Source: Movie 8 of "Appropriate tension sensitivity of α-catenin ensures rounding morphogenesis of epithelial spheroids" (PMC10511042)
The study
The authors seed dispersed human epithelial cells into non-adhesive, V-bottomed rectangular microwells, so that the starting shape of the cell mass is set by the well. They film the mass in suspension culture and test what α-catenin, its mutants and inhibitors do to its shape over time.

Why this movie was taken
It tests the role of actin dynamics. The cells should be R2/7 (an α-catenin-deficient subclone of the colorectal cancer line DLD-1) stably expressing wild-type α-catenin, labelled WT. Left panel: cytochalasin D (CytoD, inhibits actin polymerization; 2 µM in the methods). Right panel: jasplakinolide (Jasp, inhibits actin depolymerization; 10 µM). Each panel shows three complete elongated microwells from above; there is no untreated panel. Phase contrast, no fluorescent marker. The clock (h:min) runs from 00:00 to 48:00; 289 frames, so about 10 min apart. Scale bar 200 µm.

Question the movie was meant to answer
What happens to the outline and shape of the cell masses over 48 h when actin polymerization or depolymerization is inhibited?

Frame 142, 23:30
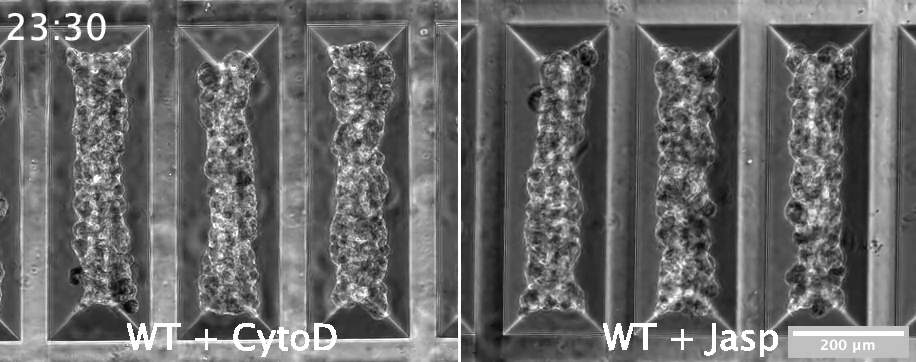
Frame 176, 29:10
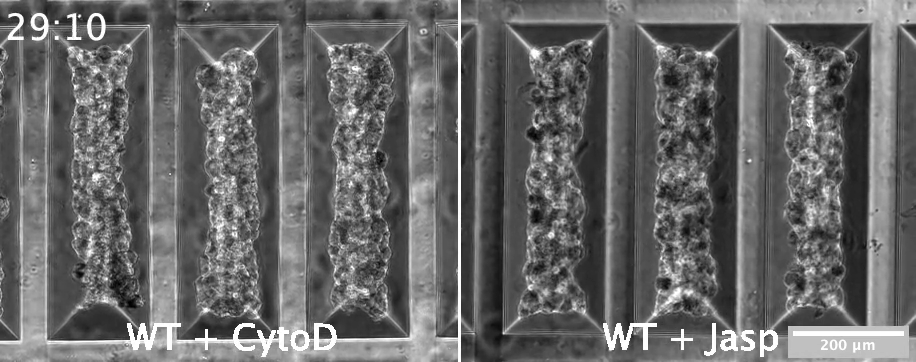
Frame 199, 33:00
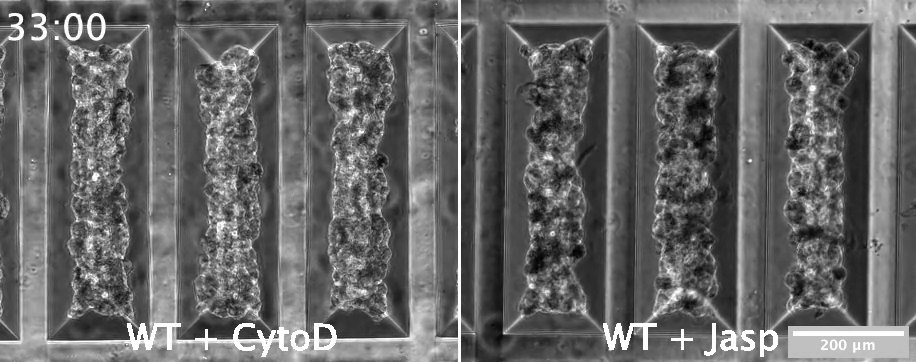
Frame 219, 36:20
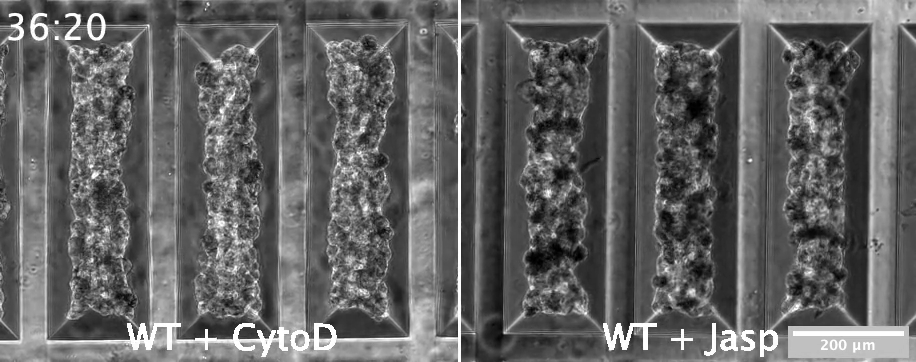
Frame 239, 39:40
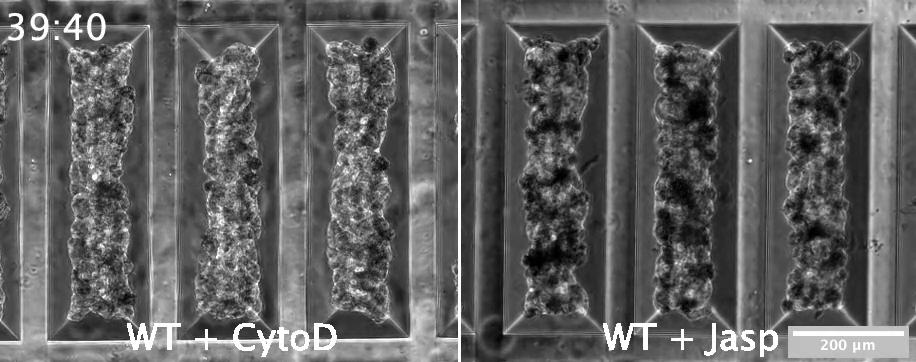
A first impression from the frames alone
Transverse dark bands form at the levels where single flank cells darkened hours earlier. Seen: a dark cell sits on one flank from about 27:20-28:40, and by 34:10-35:30 a dark band crosses the rod at that level. Lower down, a flank cell darkens by about 30:30 and a patch on the opposite side darkens by about 31:30-33:00; by 35:30-36:20 a band spans most of the width between them. Inference: whatever makes cells dark may start at exposed surface cells and pass to neighbours, and in a narrow rod a spreading patch soon spans the width and looks like a band. That would be local spread rather than uniform drug toxicity. Chance alignment is possible with so many flank cells.

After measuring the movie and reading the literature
Dark bands form as dark patches merge
In one of three jasplakinolide-treated cell rods, two dark cross-bands form at levels where an edge cell had darkened about 4 to 6 hours earlier, but most of the clustering in all three rods is what independent darkening of small cell lumps would give, so spread from edge cells is neither shown nor excluded.

Three rods of α-catenin-restored cells kept in jasplakinolide hold their shape for two days but lose transparency from about 28 h. By 48 h, 32-68% of each rod core is strongly dark, against 0.5-3% in three cytochalasin D rods. Whether dark means dead was not tested: there is no viability marker.

The described sequence is there, for two bands in one rod. In the upper band a left flank cell darkens at 28:00, its inner neighbour at 31:30 and the right-hand patch at 34:00. In the lower band a right flank cell darkens at 30:20 and a left patch at 31:50; dark material spans most of the width by 36:20.

Spread from exposed edge cells is less secure. The lower band has a third focus in the middle, 20 min after the left one, and the gap beside the right flank cell fills last. In the upper band the right patch stays bright until 31:50, then collapses in about 3 h. The cross-line in rod 3 is a narrow arc over a rounded lobe and may be partly optical.

Across all three rods, onset maps show many scattered starts. Newly dark tiles touch older ones more often than shuffled times predict, clearly by 43 h in rods 2 and 3. But a tile is about as small as a cell lobe, so I tested a null in which whole lobes darken independently. It matches most settings: the data exceed it in 4 of 24 tests with 16 px lobes and 1 of 24 with 20 px lobes. Against my reading, with larger tiles rods 1 and 2 also match a simulation with half the events spreading, and rods 2 and 3 stay correlated over two tiles.

Edges do not lead consistently. In equal strips, left flanks lead centres in none of three rods at the stricter cut-off; right flanks lead in rod 3 and, at the looser cut-off, in rods 2 and 3, where background shading may contribute. Flank and centre onsets correlate in rod 1, in rod 3 at one cut-off, and not in rod 2. Nine of 17 early flank foci had a dark centre by 36:20, but that test missed one known case.

So the bands are real; independent lumps that merge are the simplest account (about 60%), and edge-started or other contact spread remains possible (about 20%).

The paper reports lost rounding only. Fig. S5A shows the dark 48 h rod without comment, and its legend's doses conflict with the Methods. Contact-dependent spread through α-catenin junctions is known for ferroptosis. The practical point is a caution: late Jasp shape data may come from dying cells.

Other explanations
1. Local contagion starting at flank cells (first reader), about 20%. For: upper-band order; rod 1 flank-centre onset rho 0.24-0.29, shift p 0.009-0.044, and rod 3 at grey<60 rho 0.34, p 0.037; rod 1 onsets more alike across than along at 22 µm tiles (Moran 0.38-0.41 vs 0.14-0.18); flank-first rows outnumber centre-first in 3 of 3 rods (83:38, 64:57, 61:31), but that test took the earlier of two flanks against one centre. Against: with equal strips, first-to-darken is left flank:centre 14:14, 8:21, 10:12 and right flank:centre 11:17, 16:15, 14:8 (grey<50); at grey<60, 15:16, 15:15, 15:12 and 13:17, 21:10, 21:6, so only right flanks of rods 2 and 3, next to shaded background, lead. Rod 2 flank-centre rho is -0.15 to -0.18, and rod 2 is more alike along than across (0.38-0.51 vs 0.08-0.20). The lower band has its own central focus.
2. Contagion with no edge origin: included in the 20%; the lobe null leaves little room but does not exclude it.
3. Optical junction between rounded lobes as sole cause, about 10%: fits rod 3, poorly fits the block-like rod 1 lower band.
4. Wholly random onset of single tiles, about 5%: disfavoured by the late shuffle test in rods 2 and 3, p 0.10 in rod 1.
5. Other (thickness, clonal fate), about 5%. Drift or display artefact: rejected; a shift of rod 1 at about f165 coincides with the first flank darkening only.

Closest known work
Nearest: PMC11947162 (opened, passages): ferroptosis spreads to touching cells and needs α-catenin contacts. Same: neighbour-to-neighbour spread would fit α-catenin-restored cells. Differs: induced ferroptosis with death readouts; no jasplakinolide, no bands.
PMC11639682 (opened, passages): ferroptotic trigger waves at about 5.5 µm/min; the upper band moves about 12 µm/h (over 25 times slower) and in steps.
PMC13577338 (opened, passages): dark areas in brightfield HT-29 spheroids correlate with necrosis stain; poor generalisation between spheroid types.
PMC3511387 (opened, passages): jasplakinolide enhances apoptosis on VEGF withdrawal in endothelial progenitors; no spatial pattern.
PMC6409940 (listing only): jasplakinolides inhibit growth of mouse lymphoma cells.
Left as new: only the patchy, merging darkening in Jasp rods; 7 searches found no report of it.

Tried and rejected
First rod masks took in background; rod 1 was too wide, so its a check numbers are replaced by a check. My first reading that correlation vanishes at two tiles holds only for rod 1 (-0.38 to -0.02); rods 2 and 3 keep 0.08-0.15 and 0.20-0.29. Masks of rods 2 and 3 still include some halo or shadow, which can create false early flank foci. Level-shift test of flank foci: p<0.05 in 3 of 12 rod/setting tests (rod 2: 0.019, 0.019; rod 3: 0.038; never rod 1, where the bands are). Many tests, no correction, and thresholds chosen by me. The lobe null assumes 16-20 px lobes estimated by eye; lobes were not segmented. Movies 4, 7, 9 viewed: aggregates in 4 and 7 also darken late, and R2/7 rods show a few dark patches, at most 0.02 of core below grey 60; exposures differ, so qualitative only. The adjacency test was not run on CytoD rods: too few dark tiles.

